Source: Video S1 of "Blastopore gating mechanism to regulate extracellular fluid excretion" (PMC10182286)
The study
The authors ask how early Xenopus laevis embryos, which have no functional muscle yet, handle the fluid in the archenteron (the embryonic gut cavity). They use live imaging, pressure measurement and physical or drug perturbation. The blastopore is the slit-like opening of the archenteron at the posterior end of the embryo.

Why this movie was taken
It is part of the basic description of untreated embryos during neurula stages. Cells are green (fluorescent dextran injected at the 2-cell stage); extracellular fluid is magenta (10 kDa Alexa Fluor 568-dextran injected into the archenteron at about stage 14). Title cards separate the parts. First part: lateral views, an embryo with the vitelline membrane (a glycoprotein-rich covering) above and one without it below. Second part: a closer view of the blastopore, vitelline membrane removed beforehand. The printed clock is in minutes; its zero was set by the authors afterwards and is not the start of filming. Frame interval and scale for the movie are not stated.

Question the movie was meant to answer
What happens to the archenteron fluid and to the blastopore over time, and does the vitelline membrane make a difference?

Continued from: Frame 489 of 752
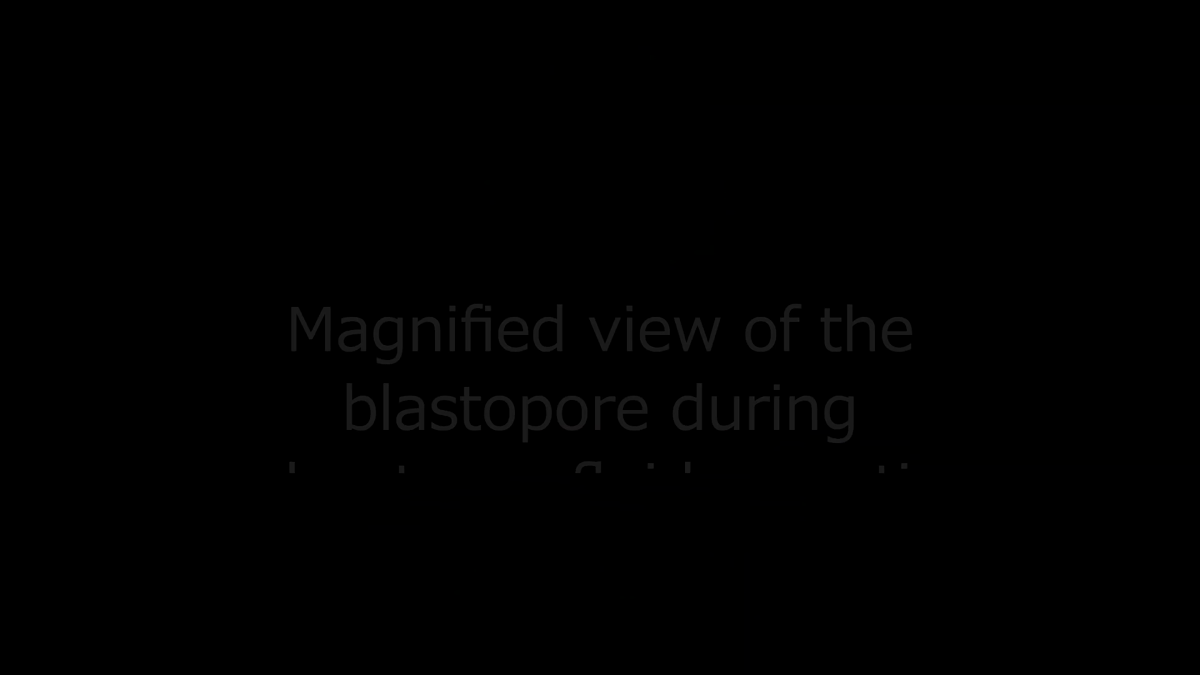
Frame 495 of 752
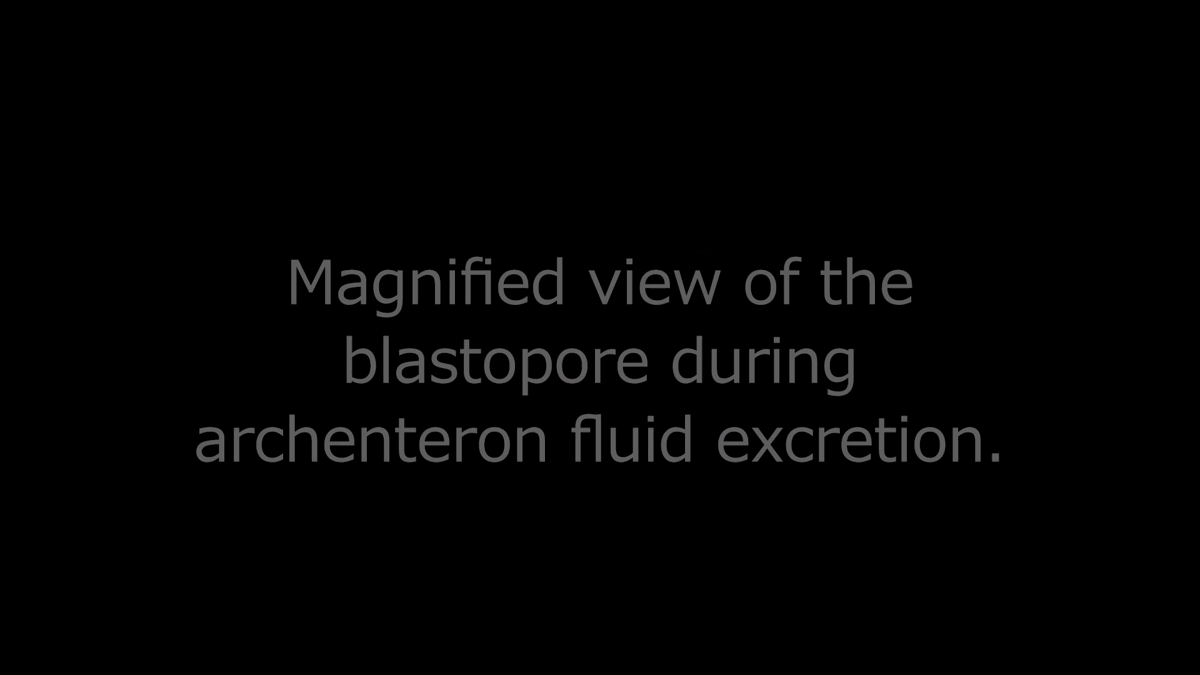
The blastopore is not yet in view, because the title card is still coming up, so this interval adds nothing about how archenteron fluid is held or released. The completed wording places the magnified view "during archenteron fluid excretion", which is the authors' description rather than evidence of how the opening behaves.

One caution applies to the coming view. The blastopore's surface lips may be only the outer end of a short passage, and the resistance that holds the fluid could lie deeper, where the surrounding tissues press together. Lips that look closed would therefore not prove a seal, nor would a visible gap prove outflow; dextran passing through is the better sign. Because the magnified embryo may not be one already seen, its timing should be compared with the lateral series only loosely.

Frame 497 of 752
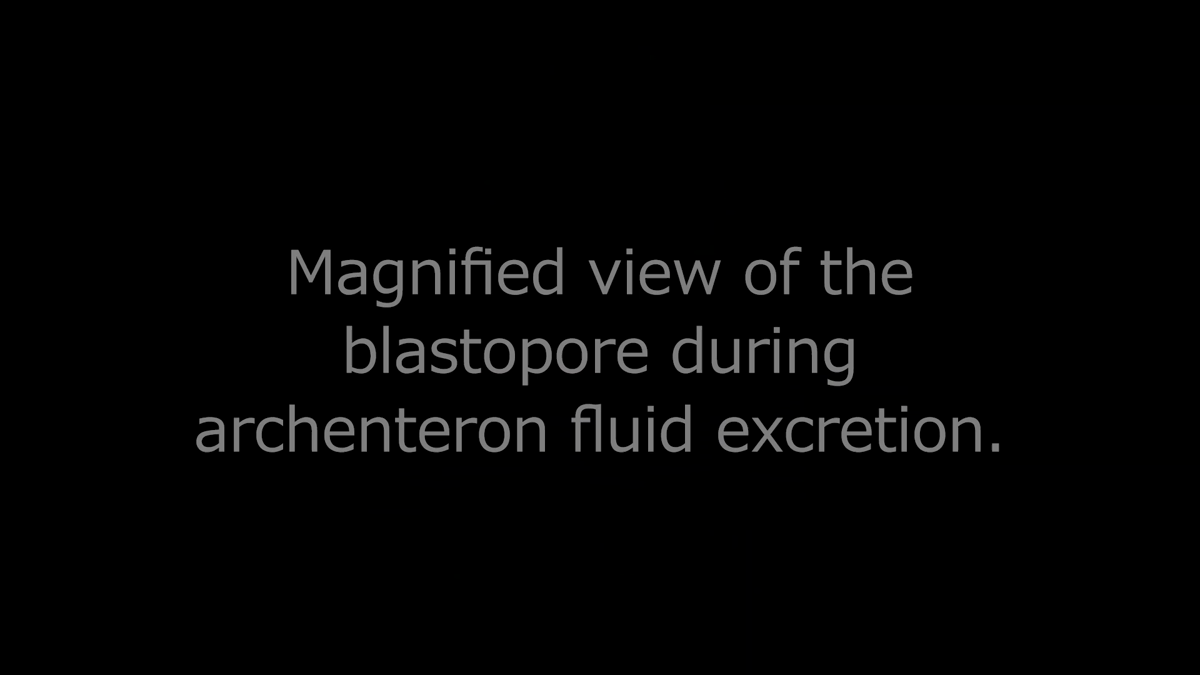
The blastopore is still out of view while the title card finishes coming up, so this interval says nothing about whether its lips are sealed, parting or passing fluid. The two explanations for release, a passive seal yielding to pressure and active opening by the surrounding cells, stand exactly where the lateral view left them.

One point will help when the tissue appears. The cell-filling dextran marks the tissue around the blastopore but not its tension or contractility, so a change in lip shape will show that cells moved without showing what moved them. Lips could be pushed apart by fluid, pulled apart by the elongating axis, or relaxed by the cells themselves. The order of events, particularly whether dextran reaches the opening before or after the lips part, will be the most useful clue.

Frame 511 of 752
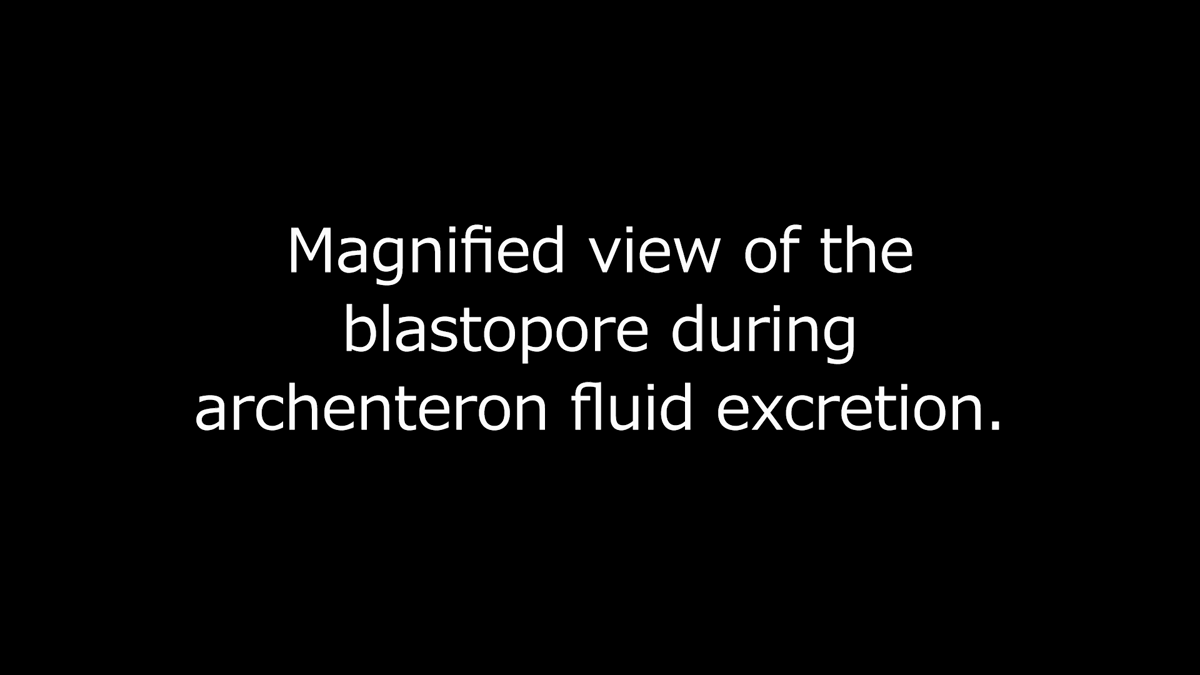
The blastopore remains out of view while its title card finishes appearing, so this interval shows nothing about the tissue or the fluid behind it, and no earlier reading changes.

One further limit applies to the close view. Dextran reports where labelled fluid is, not the pressure driving it, so a bright pool behind the blastopore would show that fluid has reached the exit but not that it is pushing hard against it. Signs of loading would have to come from the tissue, such as outward bulging around the blastopore before release and recoil afterwards. Recoil as dextran leaves would favour stored pressure and tissue tension as the drive; outflow without any shape change would leave slow leakage or a gentler squeeze by the elongating body as alternatives.

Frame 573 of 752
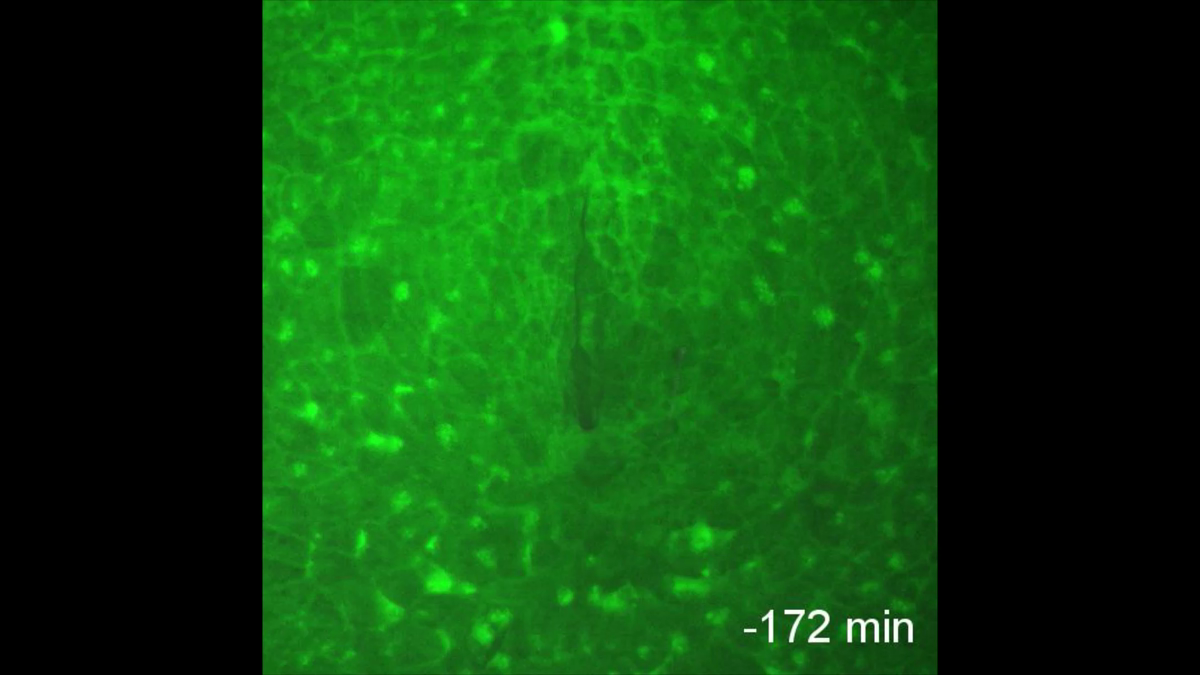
The blastopore is holding archenteron fluid in at -172 min: its lips meet along a narrow slit, and no clear archenteron dextran shows in the slit. Only a faint, thin streak of dextran signal lies on the epithelium to one side, probably a trace caught in a surface crease and not an outflow. This agrees with the lateral embryos, which still retained fluid at similar clock times. The slit is almost closed along one half and slightly wider toward the other end, yet that gap looks dark rather than dextran-filled. A partly open surface therefore does not mean leakage, and the seal may lie deeper, where the walls of the passage press together, although fluid could also be hidden beneath thick, light-scattering tissue.

The surrounding epithelium is continuous, with small, tightly packed cells near the narrow end, probably the dorsal side where the neural plate converges toward the midline. Scattered cells hold more of the cell-filling dextran, perhaps because they are smaller or rounder, or inherited more tracer. With one view there is not yet evidence for bulging, lip movement or active contraction.

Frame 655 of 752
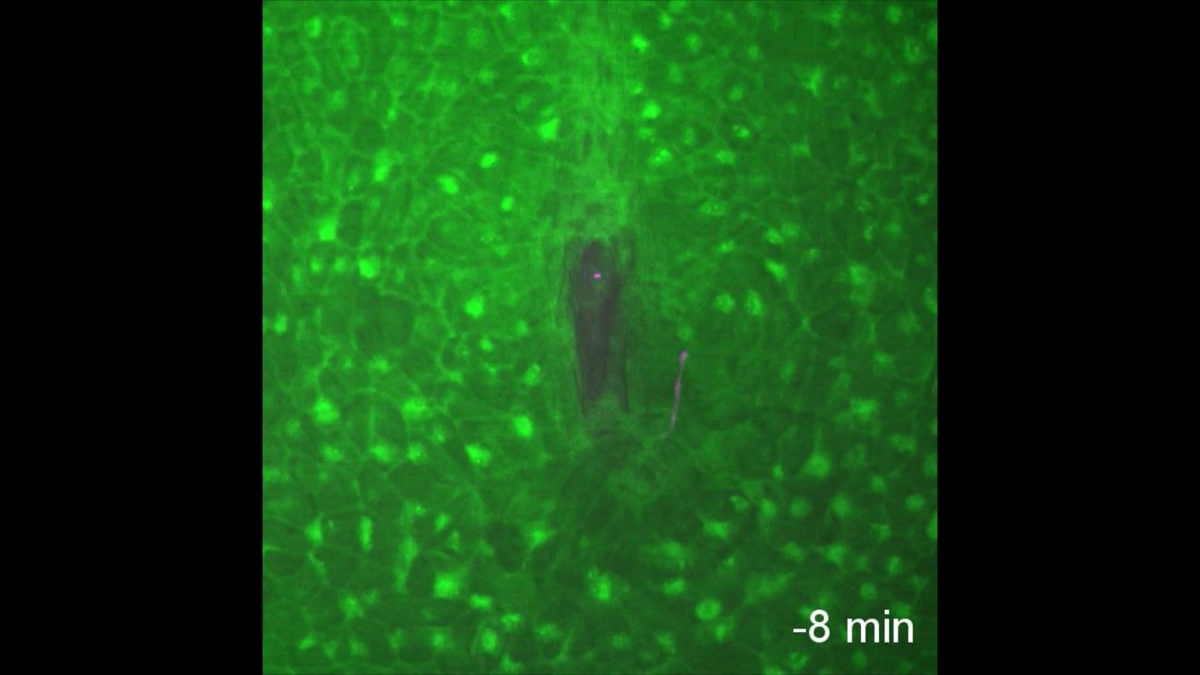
The blastopore remodels for well over an hour before any visible discharge: the slit shortens by about a fifth, mainly from its probable dorsal end, while its lips draw apart into a broader pit, most clearly from about -92 min. The shape reverses, because the ventral end, at first the wider, tapers while the dorsal part broadens. The flanking epithelium moves toward the midline throughout, so the lips are not parted by retreat of the surrounding sheet. No plume emerges by -8 min, so parted surface lips do not by themselves release the fluid, which supports a deeper seal. A tiny dextran spot persists near the dorsal end from -92 min, probably a trapped particle, and a faint haze builds steadily in the pit, either trace leakage or deeper fluid showing through a thinner floor.

The dorsal midline tissue narrows from a mesh of cells into a lengthwise-streaked band, consistent with neural folds closing toward the blastopore. That convergence could reshape the lips, but internal pressure could also widen them.

Compact bright cells become about half again as numerous and more evenly spaced in the surrounding epithelium. They are probably multiciliated cells or ionocytes intercalating from beneath, as both do in the Xenopus epidermis (PMC5483018), making uneven tracer inheritance a less complete explanation.

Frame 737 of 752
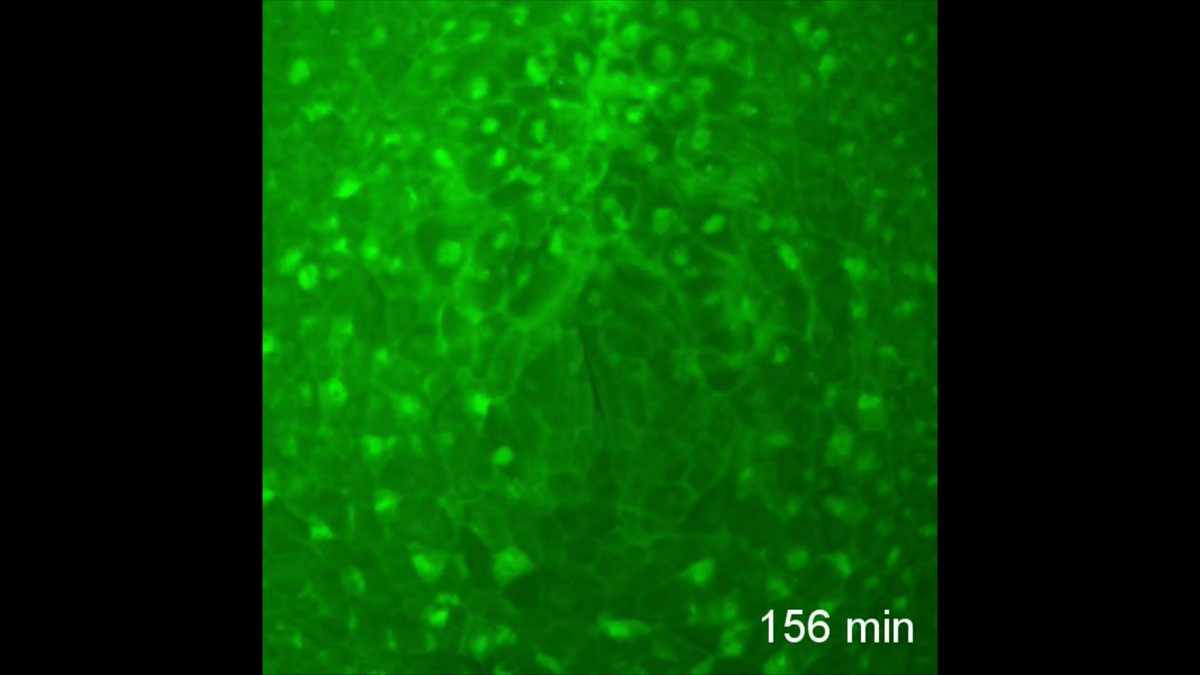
The blastopore discharges archenteron fluid abruptly and then closes slowly. At 0 min it holds only a faint haze; by 4 min dextran floods the existing pit, confirming it as the exit, while the flanking tissue has hardly moved. The flanks then retreat from the midline and the gap widens over about 20 min, so wide gaping follows the outflow. This order favours pressure overcoming a deeper seal, although active relaxation inside the passage would be hidden. A sharply bordered strip of small cells, dextran-bathed from 4 min and running dorsally from the opening, roughly doubles in width by about 32 min, so the surface folds probably part and expose the posterior neural groove. The streaked midline band noted earlier was therefore not a finished closure.

Dextran in the gap peaks near 16 min, and the glow through neighbouring tissue drops mostly between 20 and 50 min, probably as the cavity behind empties. The lips still gape at 100 min with little label left, so early resealing cannot explain the fading, and prompt elastic recoil is not evident.

The flanking tissue converges from about 84 min, covering the strip from its dorsal end toward the ventral side, and meets across the midline by about 140 min, leaving a short ventral slit. This is probably neural fold closure over the dorsal blastopore; in Xenopus the ventral remnant contributes to the anus.

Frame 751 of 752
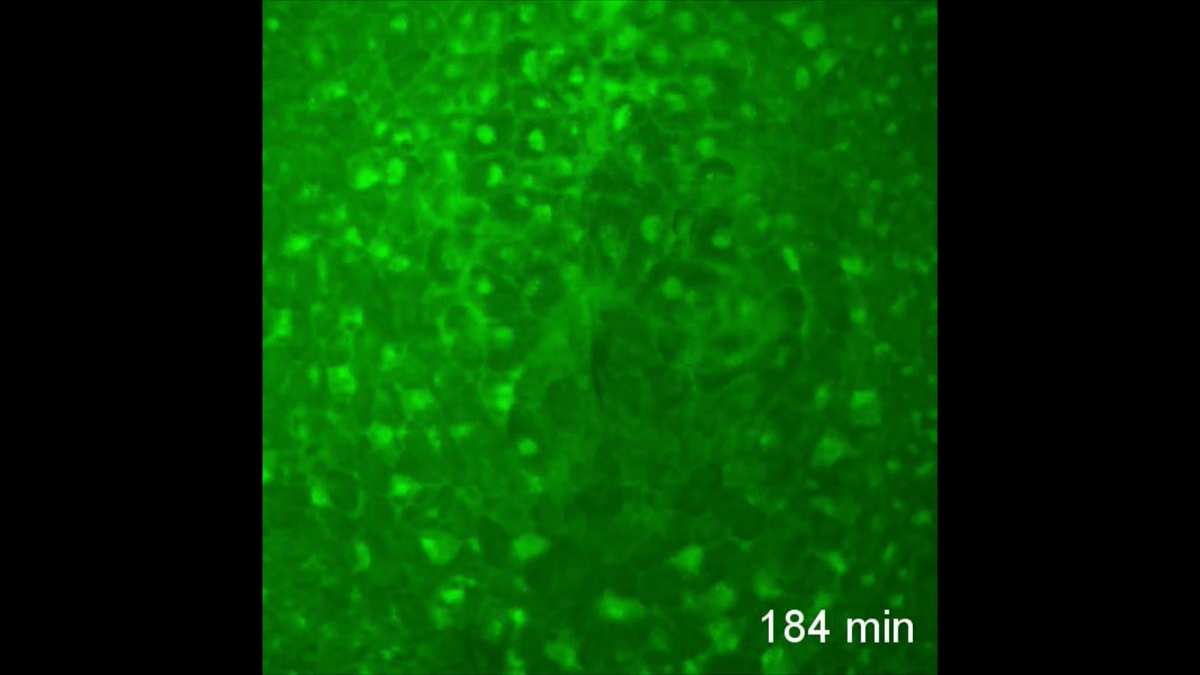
The blastopore remnant stays a narrow closed slit while the surrounding epithelium keeps drawing in around it. Recognisable bright cells ventral to the slit shift dorsally by somewhat less than their own width, and those flanking its ventral side move toward the midline, while cells dorsal to it shift ventrally only slightly. The movement is slow and spread over the whole interval, which fits continued convergence of the tailbud tissues better than a sudden contraction, although slight turning or curving of the embryo could add to it. The dorsal seam loses its sharp line as cells cover the midline, supporting the earlier reading of fold closure. The slit becomes slightly shorter and fainter, but blurring cell borders ventrally suggest that the surface is also leaving focus.

No archenteron dextran reappears, so no second labelled discharge is seen. As in the lateral views, this cannot exclude release of unlabelled fluid or show that the slit is watertight. Here the opening narrowed long after most label had gone, so closure appears to follow emptying rather than end it.

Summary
The neurula keeps fluid in its archenteron behind the blastopore, then empties it through that opening without functional muscle. From -300 to 0 min both lateral embryos retain the injected dextran while the axis forms; in the unwrapped embryo its signal falls anteriorly and rises posteriorly. Between 0 and 4 min dextran first appears at the posterior end of both. By 36 min most of the unwrapped embryo's signal is gone and its body is about a tenth shallower. Its plume disappears by 92 min, while dextran lingers around the wrapped embryo to 300 min. The unwrapped body stops lengthening as it empties and resumes after about 60 min.

In the close view, the blastopore slit broadens into a pit from about -92 min, floods with dextran between 0 and 4 min, then gapes more widely over about 20 min and is still open at 100 min. Flanking tissue meets by about 140 min, leaving a short slit at 184 min. Pressure overcoming a deep seal, helped by tissue tension, probably drives release, but the movie measures neither force.

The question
The movie answers the question partly. It shows clearly that labelled archenteron fluid leaves through the blastopore in one visible discharge (frames 349 and 737), and that the opening broadens beforehand, widens further once fluid is flowing, and narrows long after most label has gone (frames 655, 737 and 751). The vitelline membrane is not required for release: both embryos discharge, but the membrane rounds the body, delays the outside plume by about 4 min and apparently retains escaped dextran (frames 349 to 481). Whether it alters onset, pressure or volume released remains open, with one embryo per condition and clocks whose zero falls just before release in every view. The movie does not separate forced from active opening, and later release of unlabelled fluid would be invisible.

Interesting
1. The blastopore lips part for over an hour before visible outflow, although the surrounding epithelium is moving toward the midline; only a faint haze builds in the pit. A deeper seal may hold the fluid, or pressure may slowly load the lips. The delay is fairly certain; the seal is a guess. Optical sectioning of the passage during pressure recording, with local cutting or inhibition of contractility, could test it.

2. The dorsal folds part just after discharge begins, as flanking cells retreat from the midline, and meet only by about 140 min. Outflow and posterior neural closure therefore seem to share tissue and may affect each other. The retreat is clear; fold identity is inferred. Neural and mesodermal reporters, combined with early draining or blocked outflow, could test whether discharge delays closure.

3. Compact bright cells become about half again as numerous and more evenly spaced around the blastopore before release. They may be multiciliated cells or ionocytes intercalating from beneath; the pattern is fairly clear, but identity is uncertain. Live lineage reporters or staining for acetylated tubulin and proton pumps would identify them, and tracking would separate intercalation from tissue convergence.

